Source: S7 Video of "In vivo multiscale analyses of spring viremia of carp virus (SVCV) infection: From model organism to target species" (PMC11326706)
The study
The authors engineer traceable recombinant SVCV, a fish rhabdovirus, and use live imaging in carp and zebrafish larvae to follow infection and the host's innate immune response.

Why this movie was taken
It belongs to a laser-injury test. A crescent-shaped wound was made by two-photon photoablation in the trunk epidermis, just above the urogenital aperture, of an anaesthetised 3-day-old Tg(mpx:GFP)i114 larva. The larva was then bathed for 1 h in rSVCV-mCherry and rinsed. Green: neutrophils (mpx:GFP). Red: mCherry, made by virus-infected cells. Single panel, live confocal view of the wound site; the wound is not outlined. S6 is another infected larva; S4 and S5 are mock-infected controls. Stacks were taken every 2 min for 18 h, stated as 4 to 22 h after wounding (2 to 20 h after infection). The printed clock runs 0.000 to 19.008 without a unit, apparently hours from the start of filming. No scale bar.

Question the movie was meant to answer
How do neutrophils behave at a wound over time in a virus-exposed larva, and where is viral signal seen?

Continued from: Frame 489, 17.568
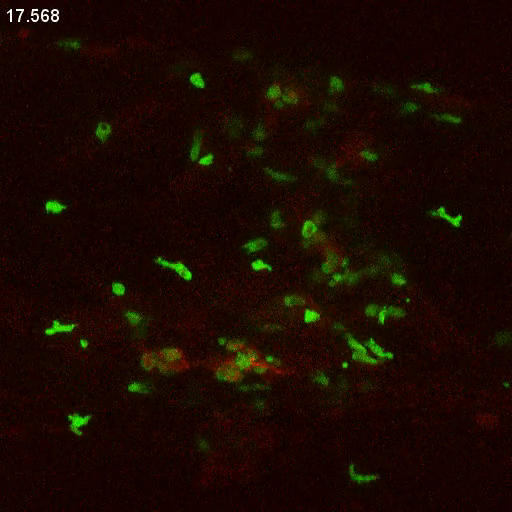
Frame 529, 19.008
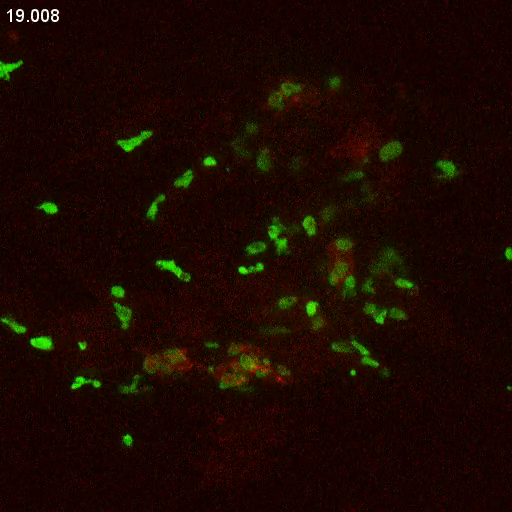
The wound ends the movie still inflamed, about 23 h after injury by the clock: anchored, vacuolated neutrophils persist while mobile ones circulate. Beside the red patch, mpx:GFP cells gather past mid-interval, and a large, smooth, dim oval cell reappears over about 20 minutes. It has the same place, size and brightness as the dim sphere that faded earlier, so that sphere had probably sunk out of the imaged depth rather than died; a new cell rounding up at exactly this spot is less likely. Only the two abrupt losses still suggest rupture or detachment.

In the concavity, a neutrophil reshapes on the spot throughout, ending branched around a reddish vacuole, so it is still alive and probably carrying cargo. Farther out, a rounded cell stays fixed while a neighbour presses against it for about 45 minutes, leaves, and another arrives; contact again removes nothing, as with the persistent arm-tip fragment.

Red signal near the bend becomes more distinct between two GFP-positive cells, though tissue returning to focus may contribute. The row and the ventral-tissue patch hold their red signal, so by about 21 h the patch is the only candidate infection focus, unproven without a viral marker. Whether virus prolonged neutrophil retention requires the mock-infected controls.

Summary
Damaged epidermis releases signals that, in other wounds, recruit neutrophils to clear debris and microbes before they die and are engulfed or migrate away (PMC6124908). Here recruitment was already advanced at clock 0, about 4 h after injury: mpx:GFP cells crowded an arc probably matching the crescent wound. Two populations then coexisted to the end (clock 19.0, about 23 h). Rounded, vacuolated neutrophils held the ventral row, some around reddish centres, while crawling cells circulated through the concavity and surrounding trunk. Clumps at the dorsal end (6.3) and bend (9.7) loosened within about an hour. From about 13, some cells left the row, a cell paused for about three hours crawled off (by 14.0), and others joined the row. Some loss was also likely: two dim spheres vanished abruptly (about 0.8 and 5.3) and GFP-positive fragments appeared near the bend from about 13. The third sphere faded by 16.7 but was back in place by 18.8, so it probably only left the imaged depth. By 19.0 roaming cells were widespread and the row dimmer, but inflammation had not resolved.

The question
The movie answers the neutrophil half fairly clearly and the viral half only partly. Neutrophils are present at 0.000, remain through 8.136 and 12.024, and still occupy the wound at 19.008, with continual exchange and selective retention. GFP-positive area around the wound fell by roughly a fifth here and a third in infected S6, against about half in mock S4 and over 90% in mock S5. That agrees with longer retention in virus-exposed larvae, but there are only two of each and S5's wound was smaller.

Red signal lies along the wound from 0.000. Both mock larvae show it too, and a diffuse halo around the wound grew even more in mock S4, so most of it is probably autofluorescence. In the row it looks more conspicuous by 19.008 because the signal is compacted and GFP has weakened; its total did not rise. One GFP-free, granular patch did emerge in the ventral tissue below the row, near the end of the gut, mainly between about 9 and 13, then nearly stopped growing. I saw no equivalent in either mock larva or S6. It could be infected surface cells, gut contents or pigment cells; viral RNA staining would decide.

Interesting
1. One neutrophil stayed linked by a thin tail from about 7.6, stretched away, recoiled at 9.7, then settled onto its anchor at the row by about 10. Its rear probably failed to release from matrix or debris (moderate confidence; gripping a neighbour remains possible). Labelling membrane and matrix, or perturbing integrins or rear contractility, would test this.

2. The oval body outside the arc apparently came from a bright pair that compacted, hollowed, lost GFP and ended with red signal alone, while wandering beyond the wound. Neutrophils touched it without removing it. I suspect a dying neutrophil carried and digested inside an unlabelled macrophage (moderate confidence). An mpeg1 macrophage reporter with an acidification or death marker would test this.

3. Vacuolated neutrophils held the ventral row for hours around reddish centres while neighbours roamed. Cargo-laden cells may lose motility (low to moderate confidence; damage or adhesion could also hold them). Tracking labelled phagosomes would test this, with uninfected wounded larvae and viral RNA staining separating debris from infection.

